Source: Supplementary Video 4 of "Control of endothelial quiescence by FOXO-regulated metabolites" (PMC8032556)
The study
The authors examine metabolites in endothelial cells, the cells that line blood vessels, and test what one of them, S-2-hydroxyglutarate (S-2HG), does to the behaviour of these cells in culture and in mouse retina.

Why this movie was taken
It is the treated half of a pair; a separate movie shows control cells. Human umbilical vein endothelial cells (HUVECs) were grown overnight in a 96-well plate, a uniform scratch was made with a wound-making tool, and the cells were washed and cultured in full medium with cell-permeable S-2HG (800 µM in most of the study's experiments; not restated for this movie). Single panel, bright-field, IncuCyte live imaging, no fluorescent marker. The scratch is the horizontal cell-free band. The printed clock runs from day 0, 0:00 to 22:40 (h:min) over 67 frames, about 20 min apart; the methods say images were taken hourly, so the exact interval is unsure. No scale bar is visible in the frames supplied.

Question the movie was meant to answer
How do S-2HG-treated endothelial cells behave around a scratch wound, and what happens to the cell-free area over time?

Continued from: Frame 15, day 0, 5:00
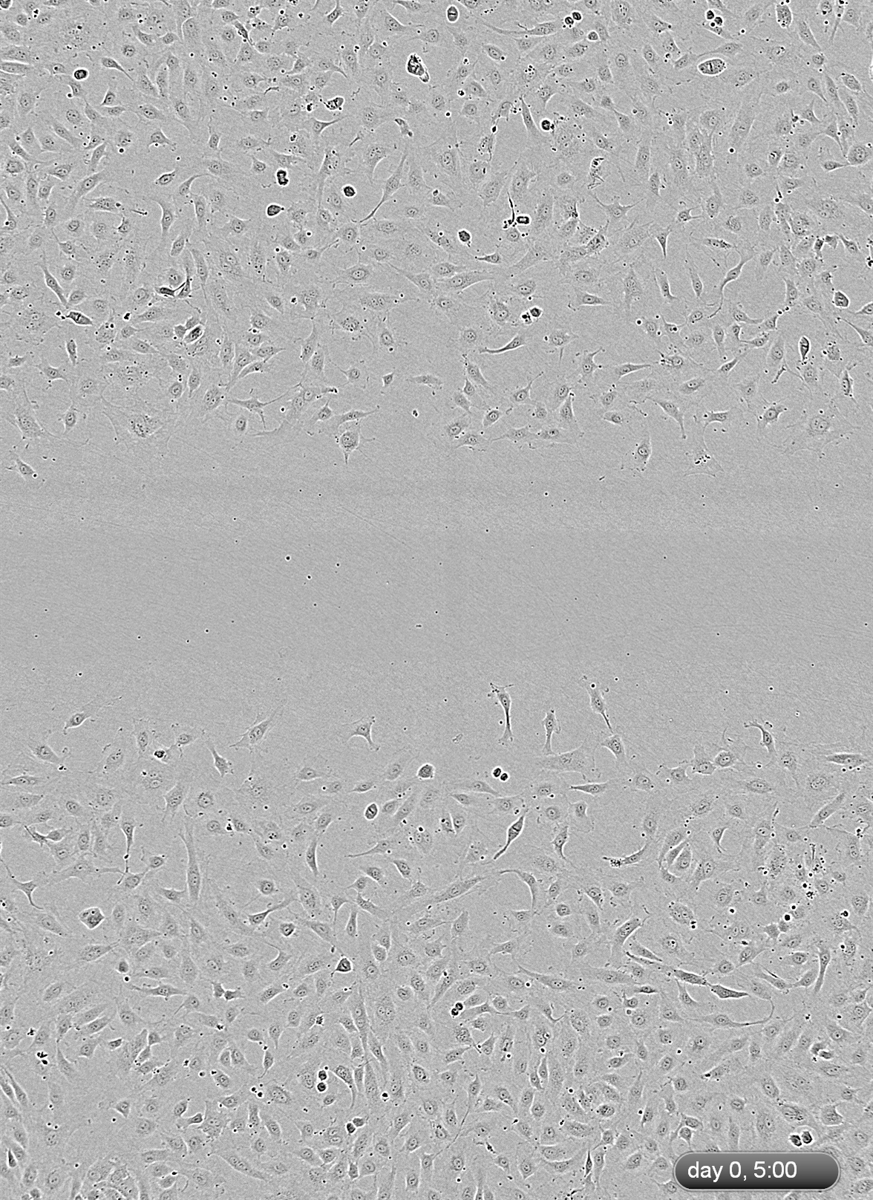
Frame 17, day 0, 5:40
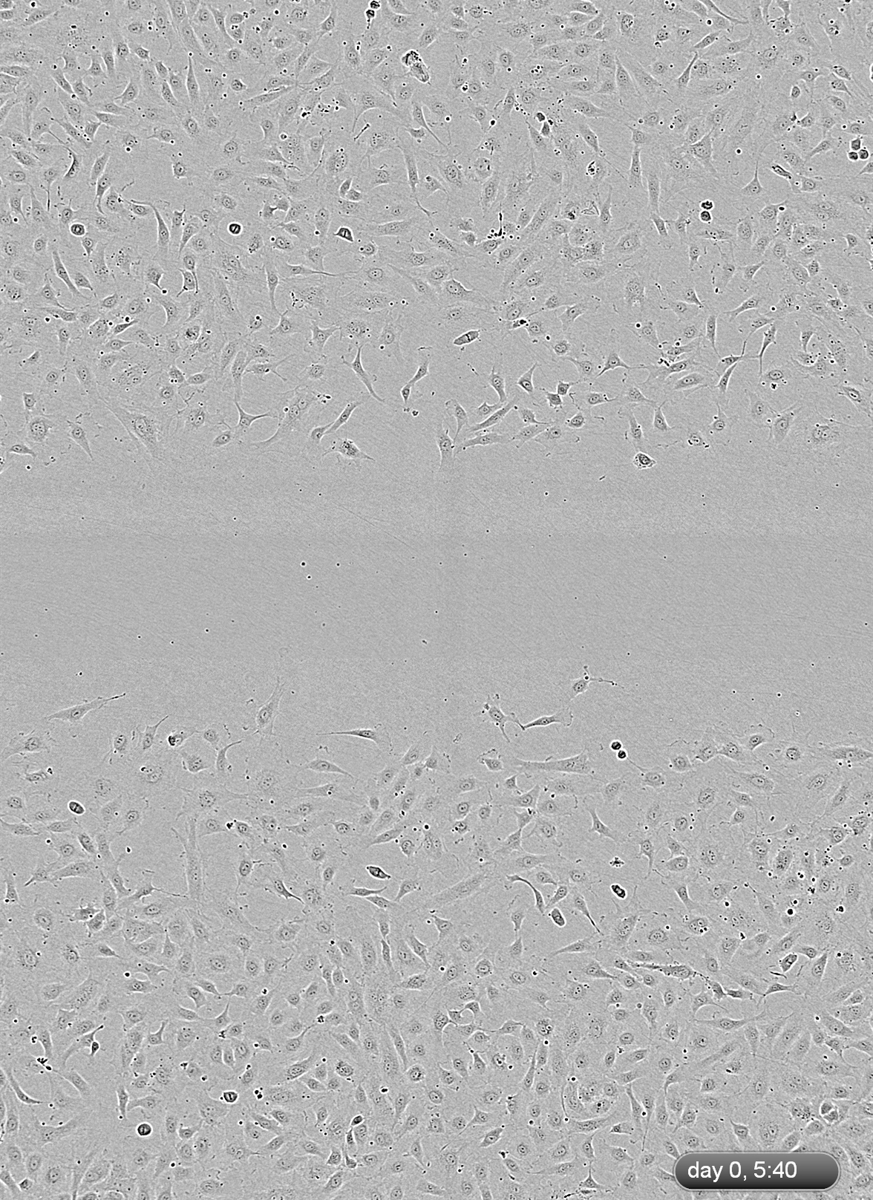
The leading endothelial cells at the lower edge lose the wound-facing polarity they had at 5:00. The companion frees its tail, becomes compact and gains about half a body length by 5:20, then throws a long, branched process sideways by 5:40. The first leader drops its tail, lies sideways, and then becomes multi-pronged. Its former follower catches up, stretches along the edge and appears to touch it again. Rear release is therefore not the only limit; a stable front also seems to be missing, probably because rival protrusions keep winning in turn. Elsewhere on this edge, two cells extend long processes toward the gap, and several upper-edge cells elongate toward it. These small, uncoordinated gains add up: by 5:40 the band has lost about a third of its starting width.

Division continues close to the wound. Two rounded lower-sheet cells are pairs by 5:20 and flattened by 5:40. Another, near the margin, rounds by 5:20 and is a pair by 5:40, as is a contracted upper-sheet cell. A slender lower-sheet cell becomes beaded at 5:20; whether it divided is unclear.

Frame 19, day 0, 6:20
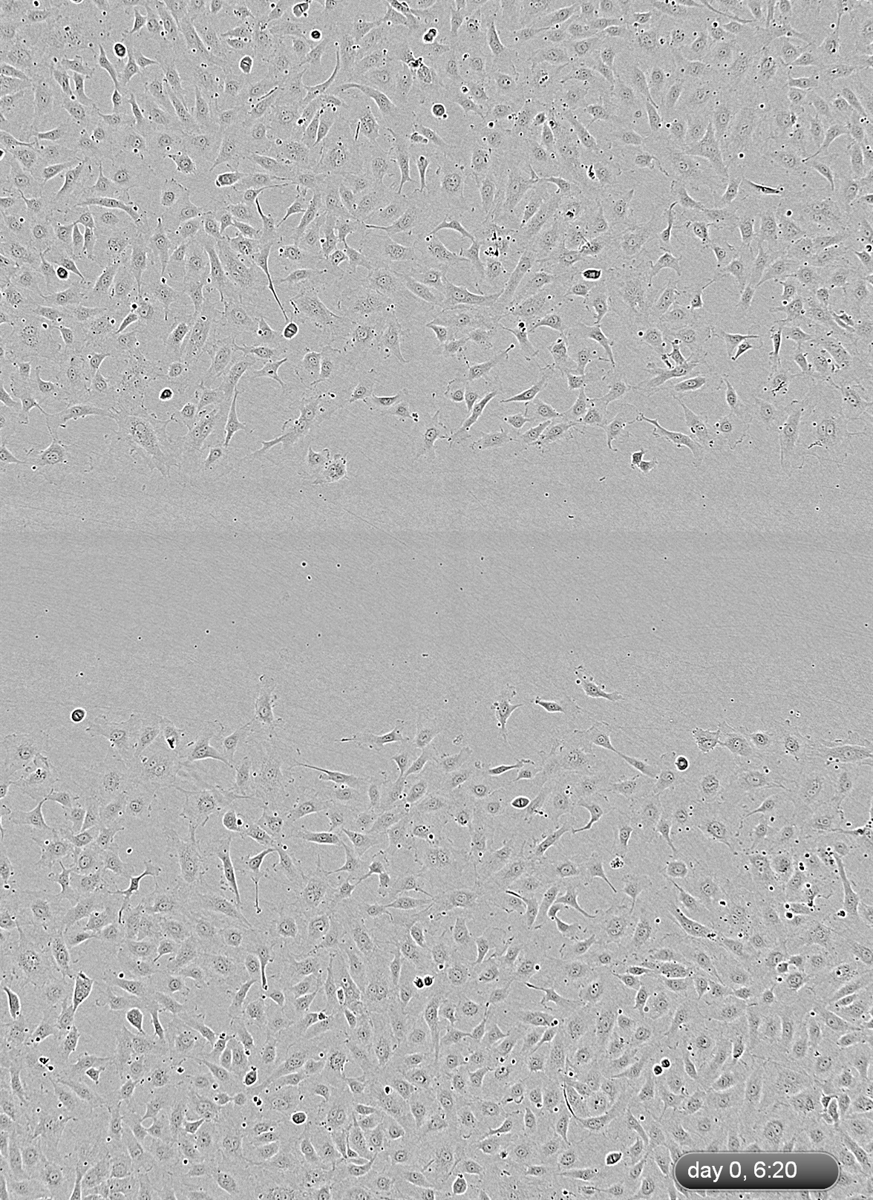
Division is now happening at the wound margin itself, where it interrupts migration. A spindle cell leading the lower edge contracts by 6:00 and is a dark-centred sphere by 6:20, probably entering mitosis. Such rounding normally dismantles most adhesions and stops crawling. On the upper edge, a rounded cell becomes two small cells by 6:20. The pair near the lower margin at 5:40 has re-spread by 6:00. The daughters then elongate while joined by a thin strand, one lying closer to the gap, so division can supply new edge cells quickly. The strand may be an unsevered cytokinetic bridge or an adhesive process.

The companion swings its long sideways process toward the gap by 6:00, then shortens it and lies oblique behind a ruffled margin. The former follower separates from the first leader, spreads compactly, then narrows with a slight advance. Polarity still switches faster than cells travel, and the gap barely narrows.

Deeper in the lower sheet, three rounded cells become pairs and another forms a metaphase-like bar by 6:20.

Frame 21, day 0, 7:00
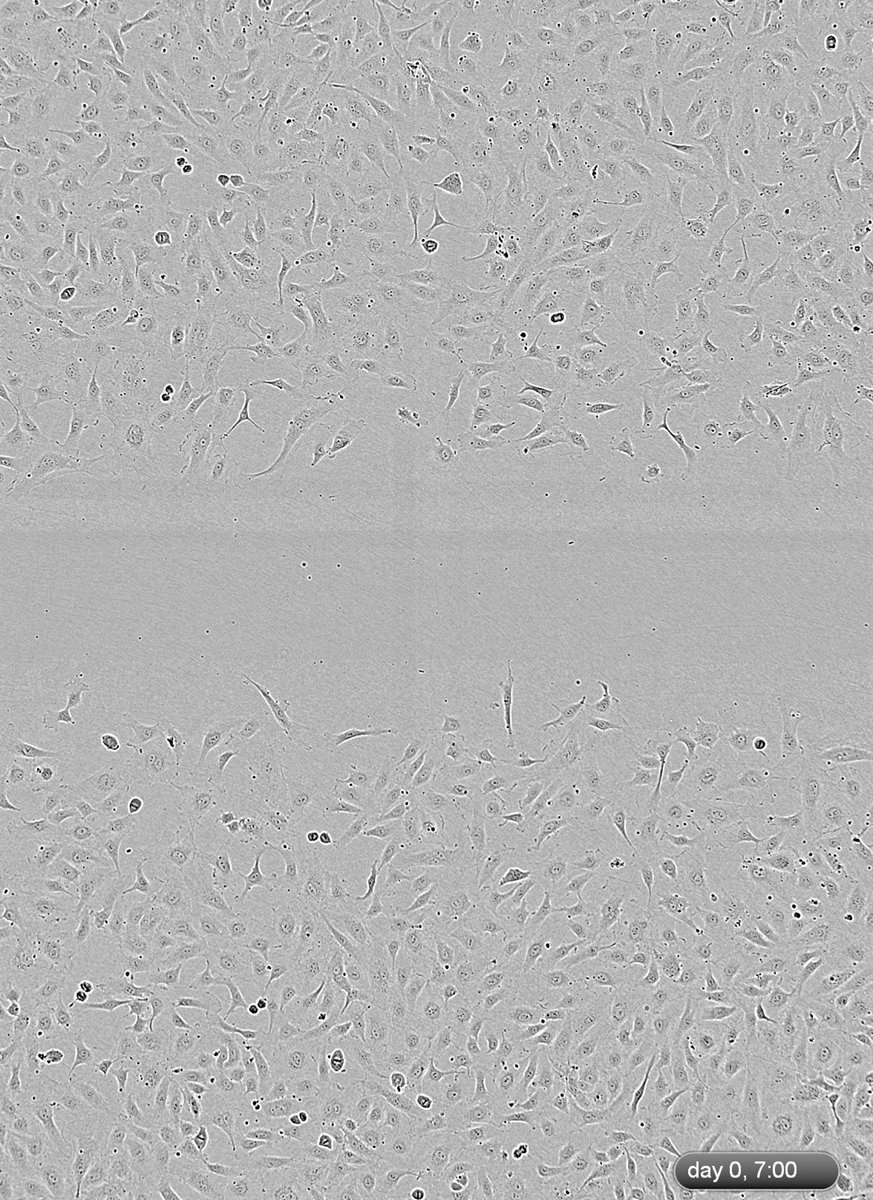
Several cells at the lower edge have narrowed toward the wound, but so far this changes shape more than position. A compact, ruffled cell becomes a spindle by 6:40 and a longer oblique one by 7:00. In the leading group, a pronged cell becomes upright and then very slender, its tip reaching into the gap. Their bodies move little, so protrusion probably outpaces rear release. Another edge cell lies parallel to the wound, so polarity is still not shared, and the gap barely narrows.

The dark-centred sphere at the margin was indeed mitotic: it gives way to small spreading cells at 6:40, and two daughters lie at the edge by 7:00, so this interruption of crawling was brief. Another cell just behind the edge rounds by 7:00.

Deeper in the lower sheet, a spread cell at 6:20 shows a metaphase-like bar at 6:40 and is a pair at 7:00; two other rounded cells also become pairs. Mitosis thus still proceeds from rounding to separation in S-2HG.

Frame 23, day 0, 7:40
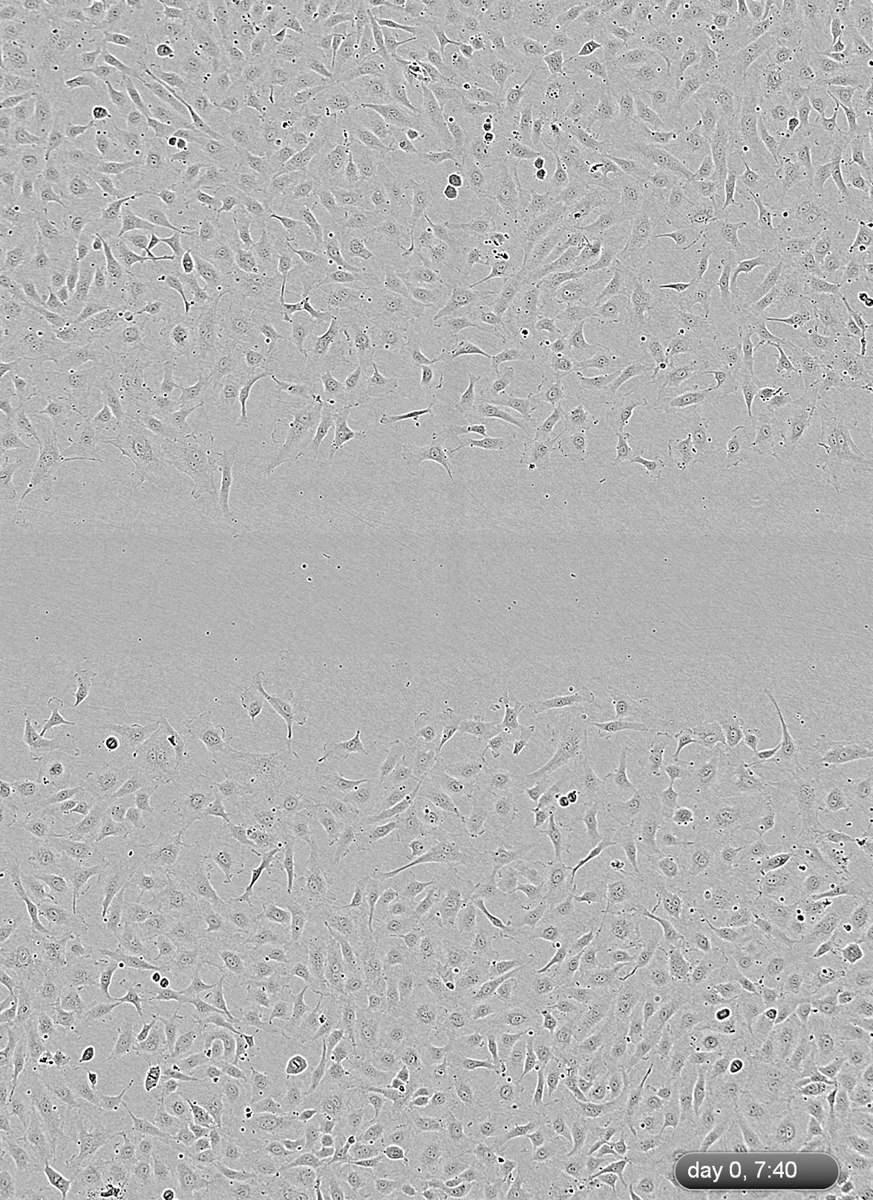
Wound-facing fronts are failing on some endothelial cells while new ones form on others, so the edge changes its leaders without advancing as a whole. On the lower edge, the very slender cell from 7:00 withdraws its tip by 7:20 and is short and pronged by 7:40. The oblique spindle broadens and ruffles with little travel, as a smaller neighbour creeps up beside it. The edge-parallel cell lengthens, then contracts into a compact, pronged form. This supports unstable polarity, with extension rarely anchored into traction. Farther along, another cell keeps a long process in the gap from 7:20. An upper-edge cell elongates at 7:20 and by 7:40 leads its margin by roughly a body length, but few neighbours follow, so the gap stays wide.

Mitosis remains brisk: a contracted upper-sheet cell rounds by 7:20 and is a pair by 7:40. A lower-sheet pair at 7:20 has flattened by 7:40, while a rounded cell near the margin now shows a metaphase-like bar.

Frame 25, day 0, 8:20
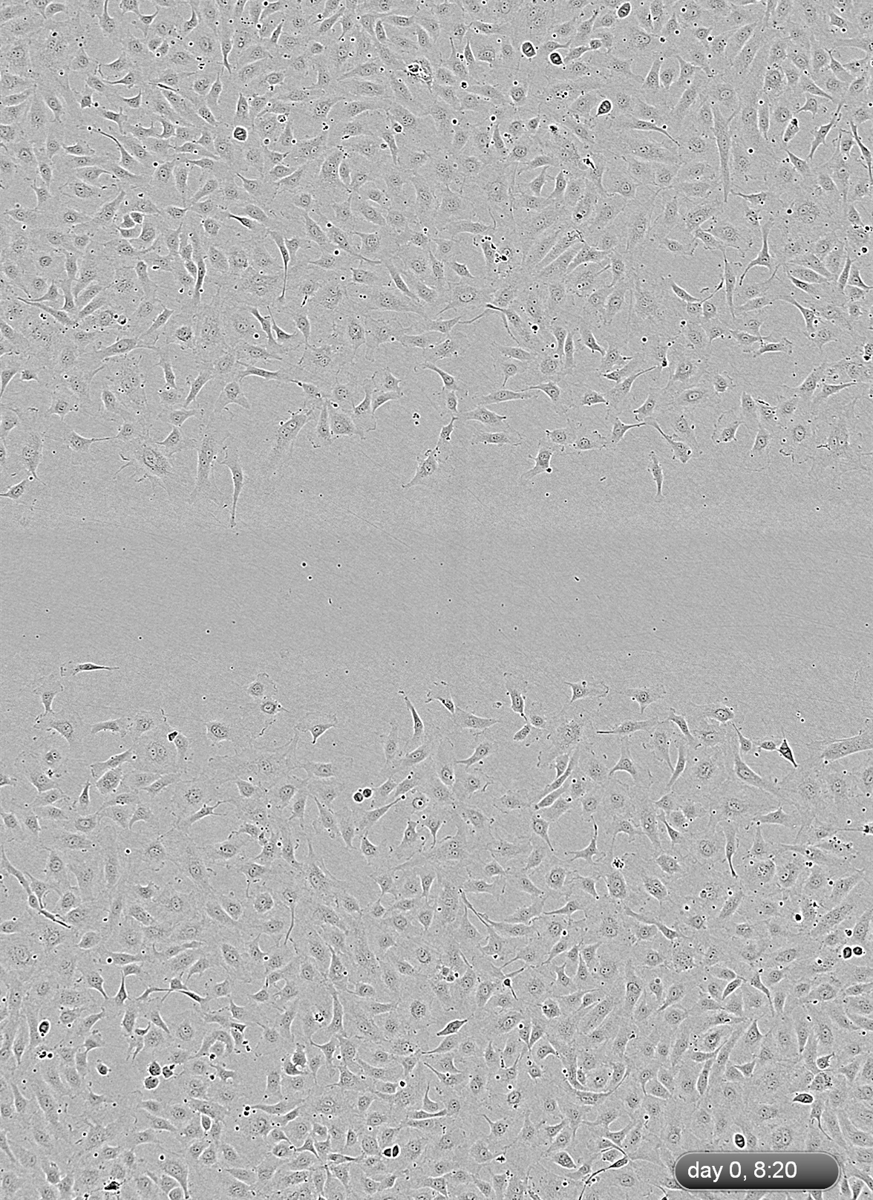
Endothelial fronts continue to collapse and reorient, so wound-facing extension still yields little closure. On the lower edge, the cell with a long process keeps it through 8:00, then loses it by 8:20 as its body becomes dark and angular; this could be retraction or the start of rounding for division. The oblique spindle shortens into a compact cell beside its smaller neighbour. A front-most cell advances slightly by 8:00, then stretches parallel to the wound. Adhesions at these fronts probably do not last long enough to convert extension into sustained traction.

The upper edge holds polarity better: its leader lengthens a process into the gap by 8:00 and keeps it, while another cell turns into a wound-facing spindle. Both remain largely isolated, so the gap is barely narrower.

Mitosis also progresses quickly. An angular, rounded lower-sheet cell shows a metaphase-like bar at 8:00 and is a pair by 8:20. The probable metaphase cell near the lower margin at 7:40 is no longer rounded by 8:00, consistent with completed division.

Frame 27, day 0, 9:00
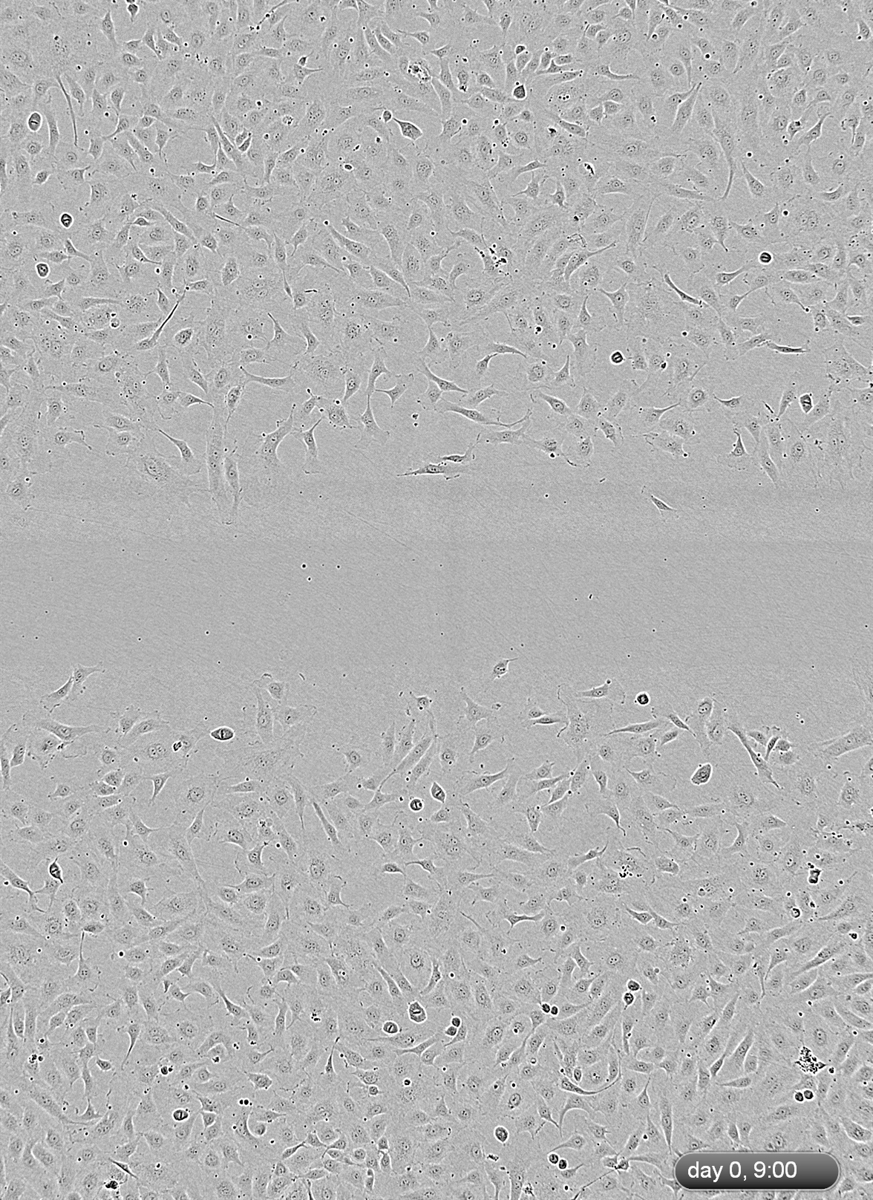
The endothelium now shows its clearest cell death so far, while division and individual migration continue. Deep in the lower sheet, an angular, contracted cell breaks into blebs and granules by 8:40 and a compact granular cluster by 9:00, probably apoptosis. Its neighbour shows a metaphase-like bar at 8:40 and is a pair by 9:00, as are three other contracted or rounded cells in that sheet. One such death, without the control, cannot show S-2HG toxicity.

Near the lower margin, the dark, angular cell rounds by 8:40 and gives two small cells by 9:00, so its contraction preceded division. A pronged cell at the edge also rounds and stays round, probably in mitosis and temporarily unable to crawl.

Polarity at the upper edge is less stable than it seemed at 8:20: one spindle turns parallel to the wound, while another shortens, then advances about a body length alone. The leader holds its process without clear travel. A single lower-edge cell also moves outward, but the gap remains wide.

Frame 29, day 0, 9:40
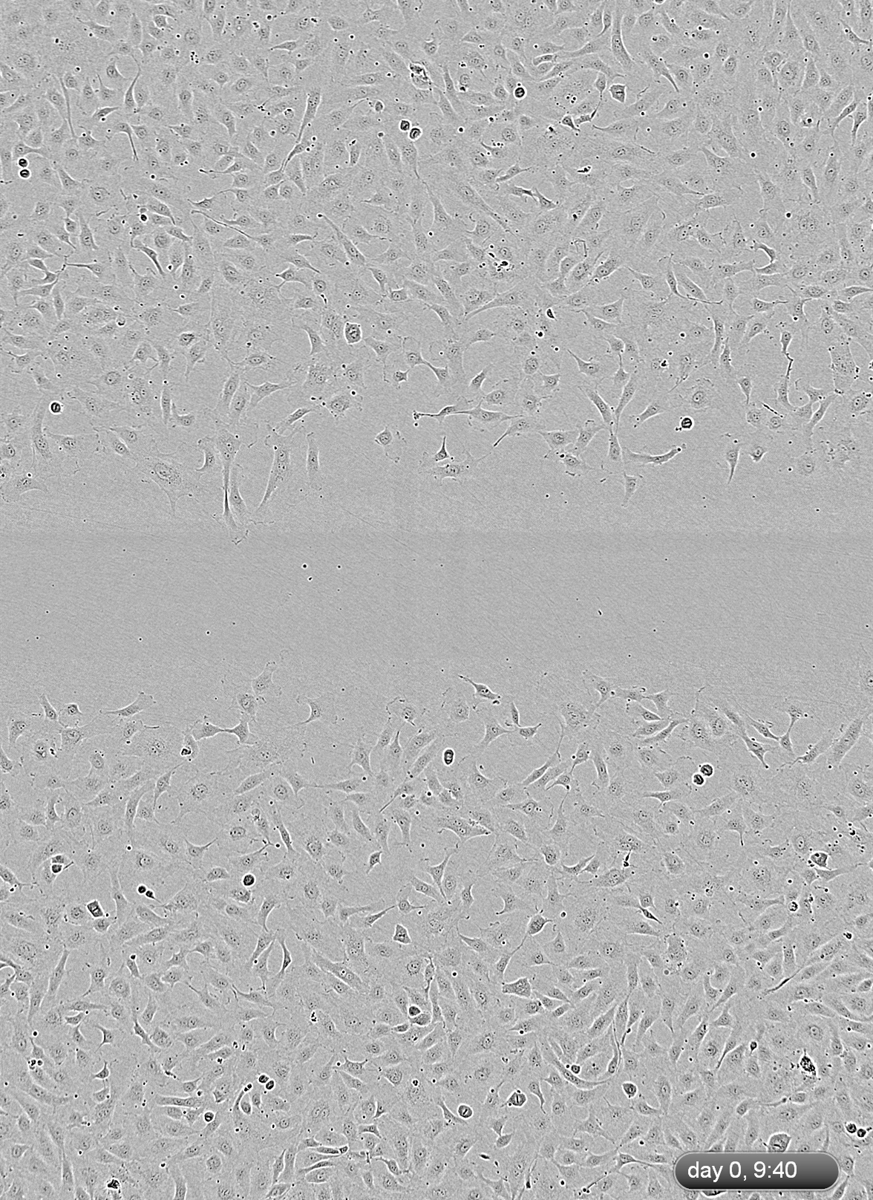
The endothelial cells that had travelled farthest alone drift back toward their sheets, so individual advances are reversible in position as well as polarity. The isolated upper-edge cell turns and moves sideways and slightly back by 9:20, and on the lower edge the outward mover of 9:00 falls back, then stretches obliquely by 9:40. Probably a lone cell keeps re-choosing its front, while weak contacts leave nothing to hold its direction. By contrast, a small group at the upper edge, lying side by side and lengthened into the gap, holds its position and extends slightly. It may be an early multicellular finger, but the gap overall barely narrows.

The pronged lower-edge cell that rounded at 9:00 was mitotic: two small daughters appear by 9:20 and spread along the edge by 9:40. Behind it, a large rounded cell passes from a metaphase-like bar at 9:20 to a pair, as does one in the upper sheet. The granular cluster persists without re-spreading, supporting death.

